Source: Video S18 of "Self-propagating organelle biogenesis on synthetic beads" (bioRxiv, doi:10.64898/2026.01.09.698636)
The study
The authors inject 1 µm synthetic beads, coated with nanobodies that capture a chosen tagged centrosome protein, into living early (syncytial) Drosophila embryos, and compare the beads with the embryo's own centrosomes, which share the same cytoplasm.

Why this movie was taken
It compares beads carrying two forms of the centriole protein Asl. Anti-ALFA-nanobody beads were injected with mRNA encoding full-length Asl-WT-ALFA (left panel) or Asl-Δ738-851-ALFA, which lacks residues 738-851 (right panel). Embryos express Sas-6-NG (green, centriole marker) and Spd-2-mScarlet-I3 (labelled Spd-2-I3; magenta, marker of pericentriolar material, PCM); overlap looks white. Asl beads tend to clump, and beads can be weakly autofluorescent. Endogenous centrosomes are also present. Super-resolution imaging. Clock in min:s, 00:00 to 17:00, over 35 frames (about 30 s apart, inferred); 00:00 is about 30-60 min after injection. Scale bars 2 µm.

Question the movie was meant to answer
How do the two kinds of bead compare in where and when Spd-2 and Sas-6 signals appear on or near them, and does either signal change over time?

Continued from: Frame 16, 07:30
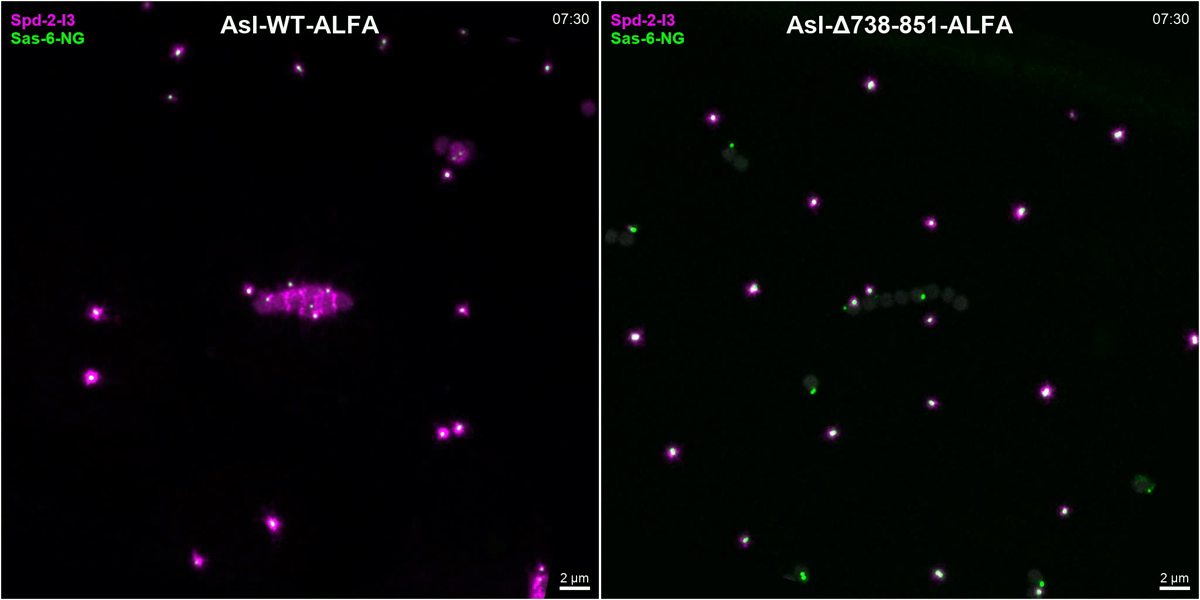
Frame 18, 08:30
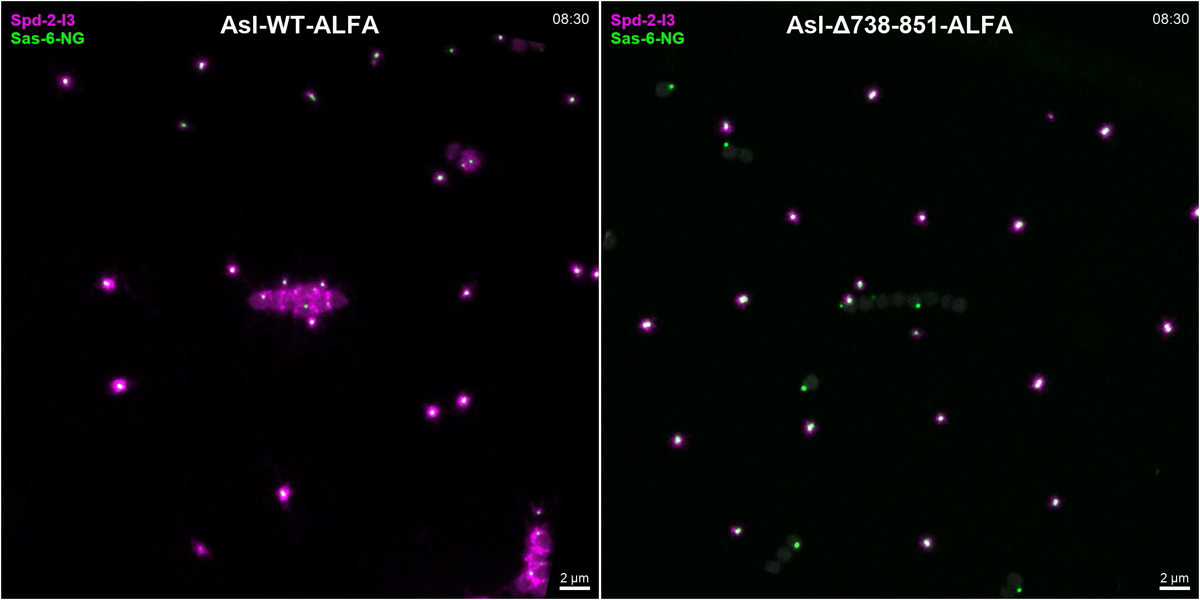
Release from WT Asl beads continues, one centriole at a time. The centriole that sat just clear of the central clump's end moves more than a micrometre farther, keeping its Spd-2 halo and supporting true detachment. A second, on the clump's lower edge, shifts from within the coat to its margin and by 08:30 is almost clear, leaving a Sas-6 focus inside the coat. Two foci along the upper edge also move out to the margin, each with a small Spd-2 halo. A Spd-2-bearing centriole projects from the tip of a large aggregate drifting into view. The coat persists, so Spd-2 held by bead Asl does not depend on these centrioles staying.

In the Δ738-851 embryo, bead surfaces remain bare and Sas-6-only foci persist. The two halo-bearing centrioles at the chain's end gain no clear distance from each other, so that separation has stalled.

The free WT pair roughly doubles its spacing, to about 2 µm. Several free centrosomes in the mutant embryo now show elongated or double Sas-6 cores, perhaps centriole pairs loosening or daughters growing, though orientation could contribute.

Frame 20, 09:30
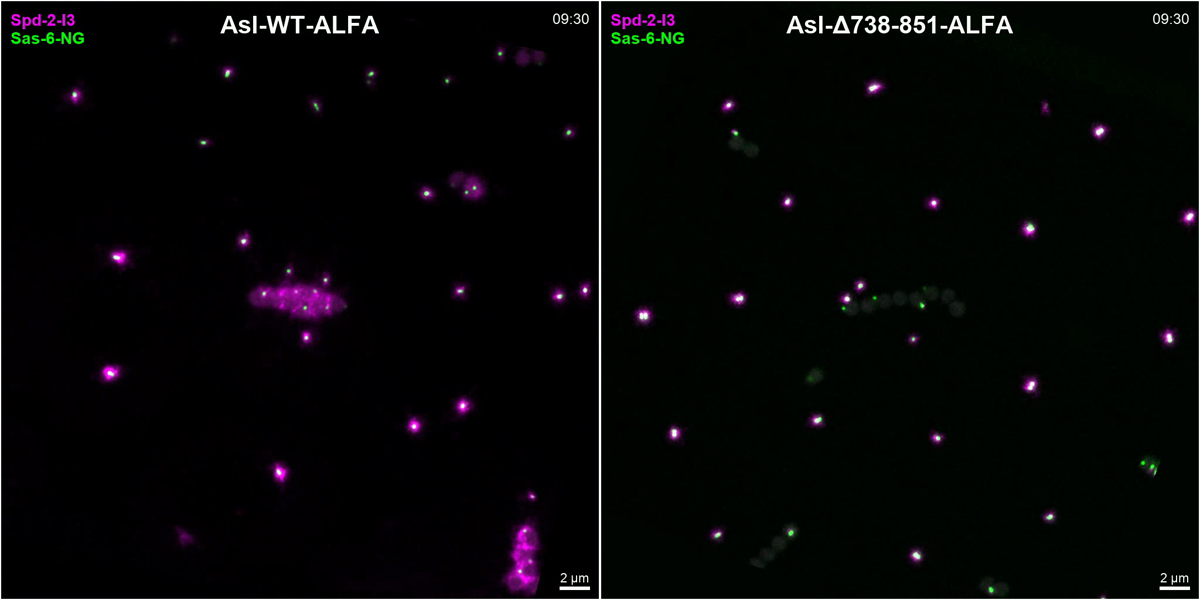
Release from WT Asl beads now spreads along the central clump's edges. The lower-edge centriole moves clear with its Spd-2 halo, and the two upper-edge foci lift off, each uncovering a Sas-6 focus that stays in the coat beneath it. One of the departing foci carries little Spd-2 and the other a modest halo, so a large PCM halo does not seem necessary for release. The centriole at the larger aggregate's tip also moves farther from its beads. The clump still keeps its Spd-2 coat, dimmer by about an eighth over the minute, and other Sas-6 foci, so bead-bound Asl continues to hold Spd-2 independently of departing centrioles.

In the Δ738-851 embryo, bead surfaces remain bare, but the Sas-6 focus on the left-hand pair and one partway along the upper chain now show a little Spd-2. This fits late, local recruitment by maturing centrioles, though the trace needs to persist. A faint Sas-6 focus elsewhere on the chain brightens more than twofold without Spd-2, possibly new assembly. A single bead loses its bright Sas-6 focus, through rotation or release. The multi-focus cluster newly in view probably moved in.

The free WT pair widens to about 3.5 µm, continuing separation alongside bead release.

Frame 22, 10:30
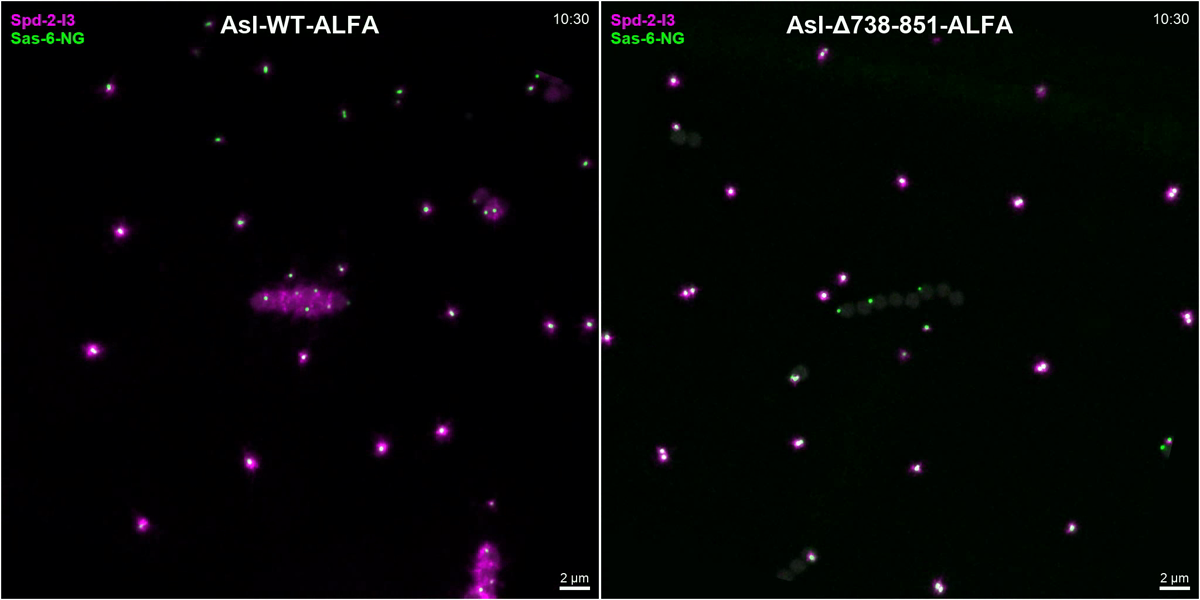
In the Δ738-851 embryo, several bead-bound centrioles now gain Spd-2 at about the same time, and some detach. The foci on the left-hand pair and at the lower chain's end acquire clearer Spd-2, as does one on the small edge cluster. On the single bead the bright Sas-6 focus returns, so its loss was probably rotation, and it now carries a distinct Spd-2 halo where it had only a trace two minutes ago. On the upper chain, the stalled end centrioles move clear together, and the focus with only a trace of Spd-2 lifts off by more than a micrometre. Two other, Spd-2-free Sas-6 foci on this chain brighten over successive frames, so new Sas-6 may be assembling while older foci leave, although a slight roll could contribute. Bead surfaces stay bare.

Free centrosomes here also resolve into paired cores, suggesting a shared cell-cycle cue. In other work, mother and daughter centrioles disengage at the end of mitosis and daughters then mature into mothers that can organise PCM (PMC4046630, PMC8325959).

WT Asl beads keep a slowly dimming Spd-2 coat and embedded Sas-6. Two released centrioles move about a micrometre farther away, while the Spd-2-poor one hovers near the clump.

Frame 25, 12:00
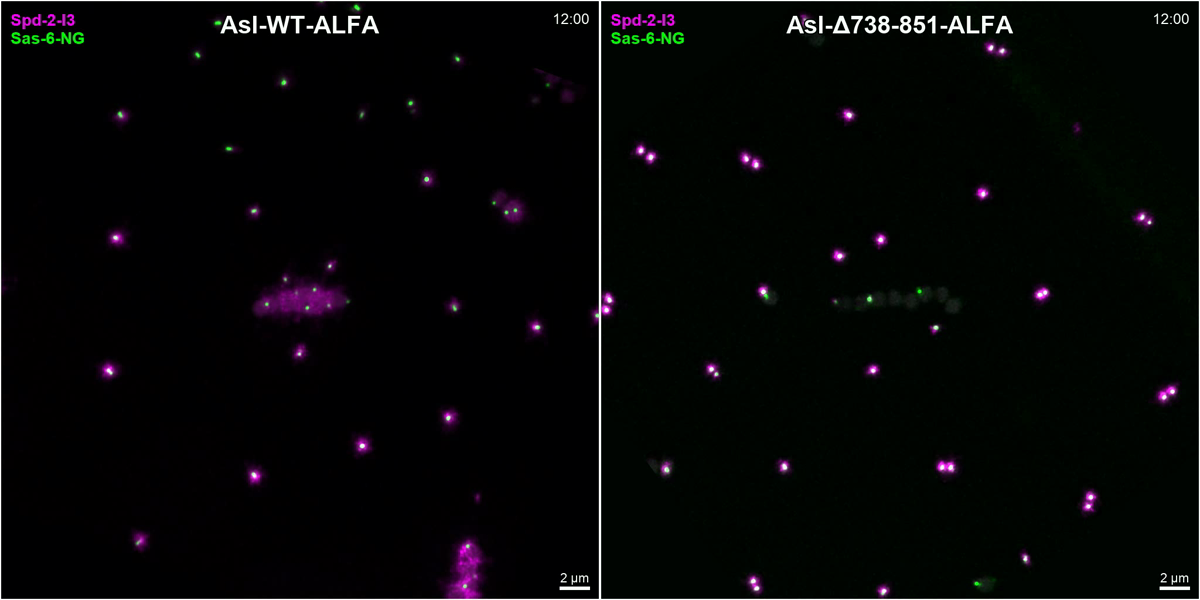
In the Δ738-851 embryo, centrosomes across the field now split into centriole pairs almost together. Many that were single or barely doubled become two Sas-6 cores up to about a micrometre apart, usually each with its own Spd-2 halo. This strengthens the case for a shared cell-cycle cue, probably centriole disengagement.

A bead-bound structure does something similar: the focus on one small bead resolves into an outer, Spd-2-rich centriole and a Sas-6 focus with little Spd-2 against the bead. The same asymmetry appears in a free pair, so bead-associated centrioles may follow the normal programme, though rotation could expose a second focus. The pair released from the upper chain moves farther away and apart, and the detached Spd-2-poor focus gains some Spd-2. Of the two bright Sas-6 foci partway along the chain, one gains Spd-2 steadily over the last 90 s and the other stays without it, on equally bare beads. The focus at the chain's end also gains a little Spd-2.

In the WT embryo, bead release has largely paused, with freed centrioles hovering near the clump. Its Spd-2 coat persists but is about a fifth dimmer and slightly smoother. With few free pairs splitting here, the embryos are probably out of phase, so timing should not be attributed to the Asl mutation.

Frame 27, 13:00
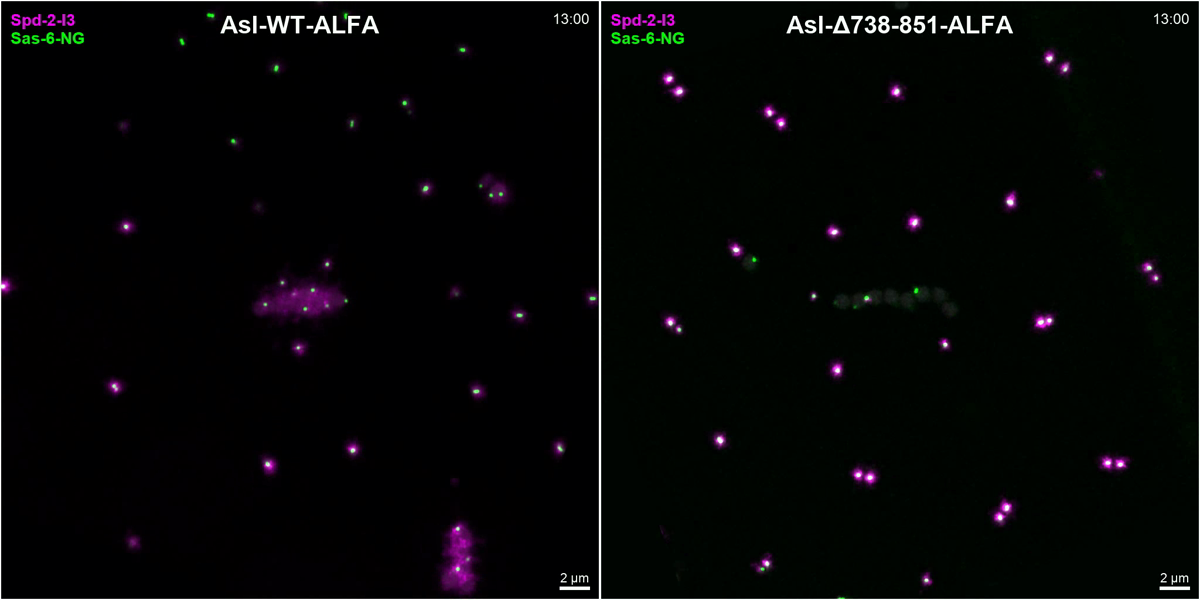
In the Δ738-851 embryo, bead-bound centriole pairs appear to come apart asymmetrically while the free pairs widen, further linking release to the embryo's own cycle. At the small bead that resolved into two foci, the outer, Spd-2-rich centriole moves clear, ending about a micrometre away, and leaves a Spd-2-free Sas-6 focus on the bare bead. That focus stays attached, making rotation less likely. A Sas-6 focus with weak Spd-2 at the upper chain's end also detaches by more than a micrometre, showing again that little PCM is enough for release. The Spd-2-poor focus released earlier rounds up with a clearer halo now that it is free, fitting late maturation. Of the two bright Sas-6 foci on the chain, one keeps and slightly increases its Spd-2 while the other still lacks it. Two faint Sas-6 spots now show near the end the centriole has just left.

In the WT embryo, no new release is visible. The clump's Spd-2 coat dims by a further eighth yet keeps its Sas-6 foci, while tracked free centrosomes lose about a quarter of their Spd-2 in the same minute, so coat and centrosomes are declining together. Some free centrosomes have bar-shaped Sas-6 cores, possibly engaged mother-daughter pairs; those losing Sas-6 signal have probably left the focal plane.

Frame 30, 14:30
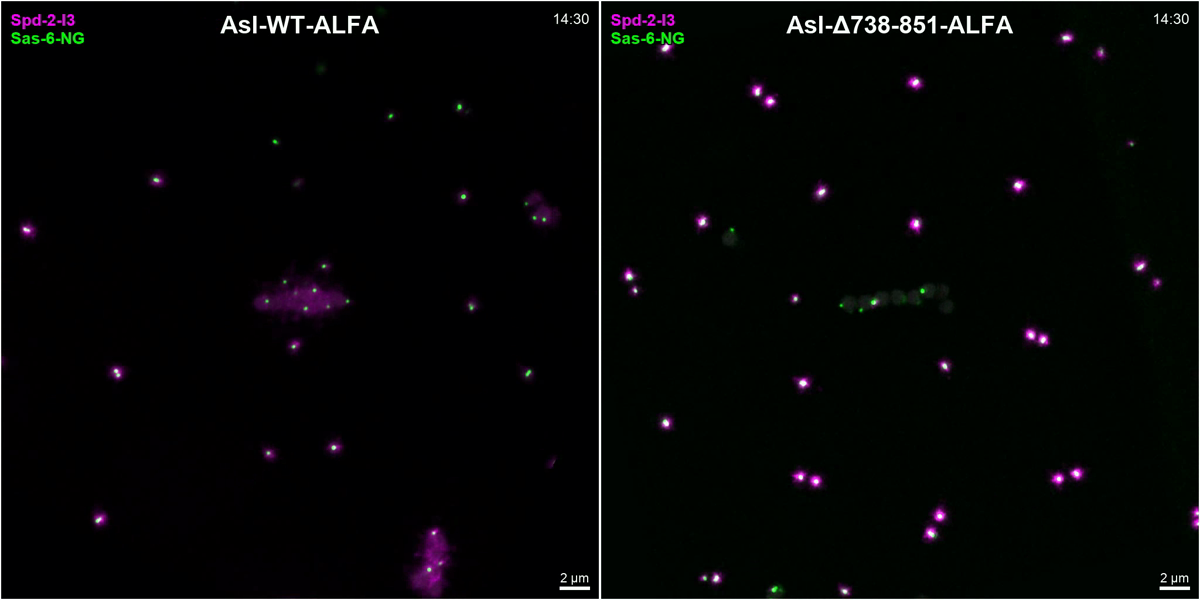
In the Δ738-851 embryo, bead-bound Asl now probably supports a fresh round of Sas-6 assembly while PCM recruitment stays tied to individual centrioles. Two faint foci at one end of the chain, near where a centriole recently detached, brighten two- to threefold over successive frames while that end hardly turns, so growth is likelier than rotation. Both lack Spd-2. Their larger neighbour holds the Spd-2 it gained earlier and stays attached. The other bright focus, on an equally bare part of the chain, shows almost none, again fitting asynchronous maturation.

The centriole that left the small bead drifts to about 2 µm from the focus it left behind, and free pairs widen slightly, as if one post-disengagement programme runs on and off beads.

In the WT embryo, Spd-2 falls together on beads and centrioles. The coat loses almost a fifth of its signal in this interval and free centrosomes about as much; since 08:00 each has lost a little over half. The coat therefore probably follows the same cell-cycle-driven PCM loss, although bleaching or focus may contribute. It looks more persistent because it is large and its base layer stays visible, whereas small halos shrink until Sas-6 dominates. The clump's Sas-6 foci hold position. One free centrosome resolves into two cores.

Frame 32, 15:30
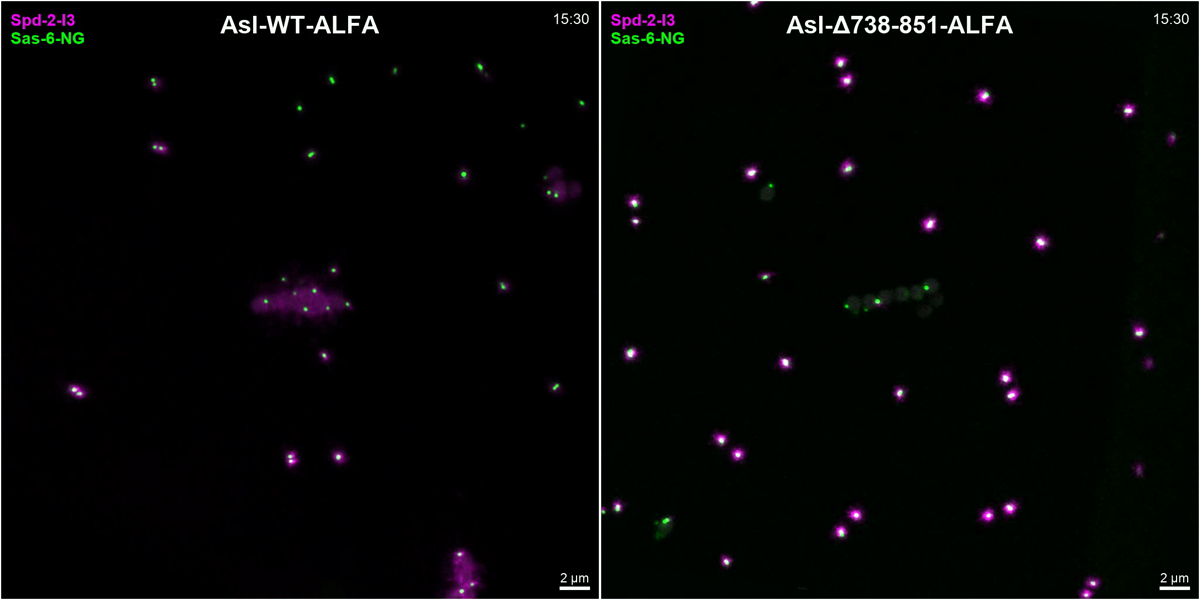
In the WT embryo, free centrosomes now begin to resolve into centriole pairs: those above and below the clump, single or barely doubled a minute ago, show two Sas-6 cores within small halos. This resembles the splitting seen earlier in the mutant embryo and fits my suggestion that the two are out of phase. Halos of some free centrosomes also stop shrinking and begin to regain Spd-2, and the clump's coat stops dimming. In other work, centrosomal Spd-2 falls before mitotic entry and starts to rise again as centrosomes separate at the start of S phase (PMC10898259), so this embryo is probably starting a new cycle and the beads follow it. Sas-6 foci stay embedded in the clump, and several free centrioles nearby still carry almost no Spd-2.

In the Δ738-851 embryo, the chain focus that holds Spd-2 loses about a quarter of it while its Sas-6 stays bright, a change small enough to be focus. The end Sas-6 focus persists, modestly supporting fresh assembly, but its smaller neighbour dims. The weakly coated free centriole travels more than 2 µm farther off with a stretched halo. Other free centrosomes keep full, spiky halos.

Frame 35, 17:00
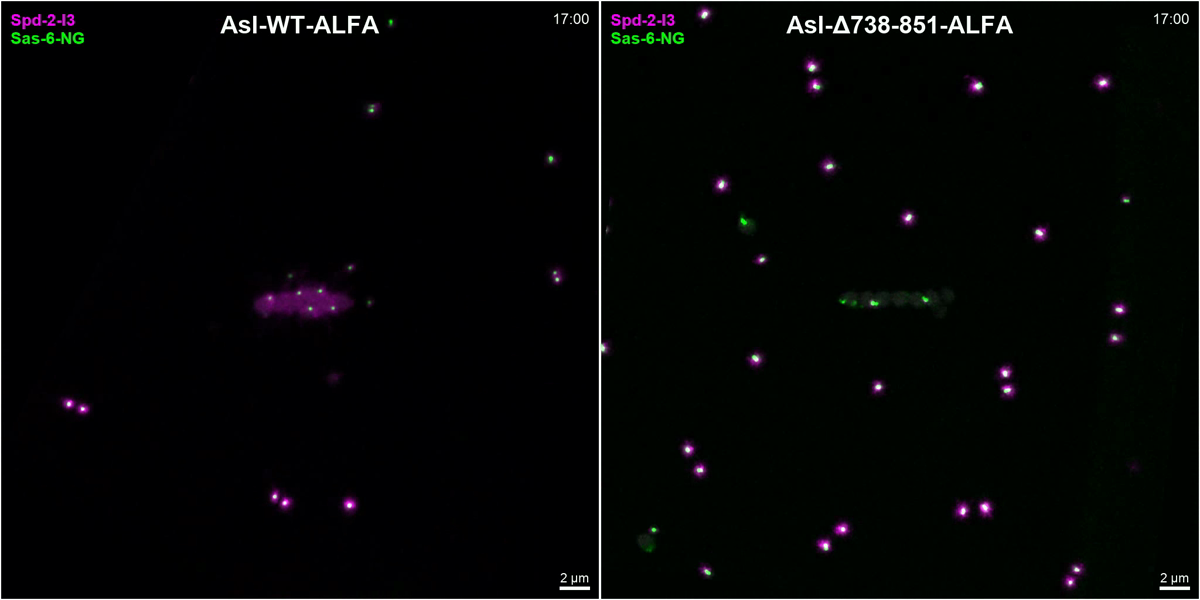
In the WT embryo, free centriole pairs continue to split: two pairs whose cores nearly touched at 15:30 now sit about 0.75-1 µm apart, each centriole with its own Spd-2 halo. This echoes the earlier mutant splitting and supports the idea that the embryos are out of phase. The Sas-6 focus at the clump's end gains a small Spd-2 halo and then slips clear, so release resumes as the free pairs split, as it did around 05:00. The clump's coat brightens by about a fifth while free centrosomes regain Spd-2, and it looks more even, so its earlier dimming was part of a cycle and not lasting loss.

On the Δ738-851 chain, the focus with Spd-2 keeps it at a fluctuating level, and ends as a Spd-2-bearing core beside a Sas-6-only lobe, perhaps a new Sas-6 structure beside it or a turned pair. Another Sas-6 focus becomes two-lobed with at most a trace of Spd-2, possibly through assembly or turning. Free pairs here hold their spacing.

To the end, WT Asl holds Spd-2 across the bead, whereas Δ738-851 Asl supports Sas-6 foci on bare beads. Residues 738-851 therefore appear necessary for coat-wide Spd-2 recruitment but not for Sas-6 accumulation.

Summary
Asl normally sits around the centriole wall, where it promotes Sas-6 assembly (known to work through Plk4) and helps recruit Spd-2 to build PCM. On beads, these jobs separate. From 00:00 to 17:00, WT beads hold a Spd-2 coat with embedded Sas-6 foci, whereas Δ738-851 beads stay essentially bare but carry discrete Sas-6 foci.

Both kinds of bead release Spd-2-bearing centrioles and usually keep a Sas-6 focus behind, in step with their own embryo. In the Δ embryo a free centrosome pair parts at 01:00-02:00 and beads release at 02:00-04:00; free centrosomes split together around 11:00-12:30 and beads release again at about 10:00-13:00, with a few departures between. In the WT embryo pairs part from about 03:30 and beads release at 05:00-09:30; pairs split again at 15:00-17:00 and one focus slips off by 17:00. The WT embryo therefore runs a few minutes behind. Its coat follows the same rhythm: it dims by about a third to 03:00, brightens to 06:00, falls by about 60% to 15:00, then regains about a fifth by 17:00.

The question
Largely answered for where, partly for when. WT Asl gathers Spd-2 across the bead, unevenly between beads, and Δ738-851 Asl does not. Both support Sas-6 foci, so these residues appear necessary for coat-wide Spd-2 but not for Sas-6 accumulation. Spd-2 near Δ beads follows individual Sas-6 foci, many of which gain it in place and then detach.

Both signals change. The WT coat rises and falls with the halos of free centrosomes, although bleaching or focus may add to its overall decline. On Δ beads, Sas-6 foci gain Spd-2 one by one, and new or growing Sas-6 foci appear at 09:00-10:30 and 12:30-15:00, some near sites just vacated. Onset preceded filming. Asl loading is not shown here, Asl-free beads are absent, and one embryo per condition, out of phase, prevents comparison of amount.

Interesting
1. Sas-6 forms a few discrete foci on beads presumably coated all over with Asl. In another movie of this study, tagged Asl covers WT Asl beads while Plk4 gathers in a few dots that brighten and fade, and beads with Plk4-binding-deficient Asl lack such dots. Plk4 symmetry breaking (modelled in PMC10659181) may therefore choose the Sas-6 sites. Moderate confidence. Test: image Plk4 and Sas-6 together on Δ738-851 beads, then inhibit or titrate Plk4.

2. A bead may act like a mother whose daughters mature and disengage: foci gain Spd-2 on the bead, resolve into a Spd-2-rich outer and a Sas-6-only inner part, and the outer part leaves when free pairs split. Moderate to good confidence, helped by another movie in which a particle beside an Asl bead doubles; undocking endogenous centrosomes are not fully excluded, and some Spd-2-poor foci also leave. Test: photoconvert endogenous centrioles before injection, block disengagement, and check by electron microscopy whether foci are centrioles.

3. Bead-bound Spd-2 cycles like a centrosome's. From 08:00 to 14:30 the WT coat and tracked free centrosomes each lose a little over half their Spd-2, and both recover as pairs split. Asl on a bead may thus hand Spd-2 to the same Polo-dependent, cell-cycle-timed pathway, perhaps through Ana1, which helps recruit Polo to mother centrioles (PMC8325959); the deletion may break that link. The rhythm is visible in one WT embryo; the cause is a guess. Test: image Ana1, Polo and Cnn on both beads with a cell-cycle marker, and arrest the cycle.

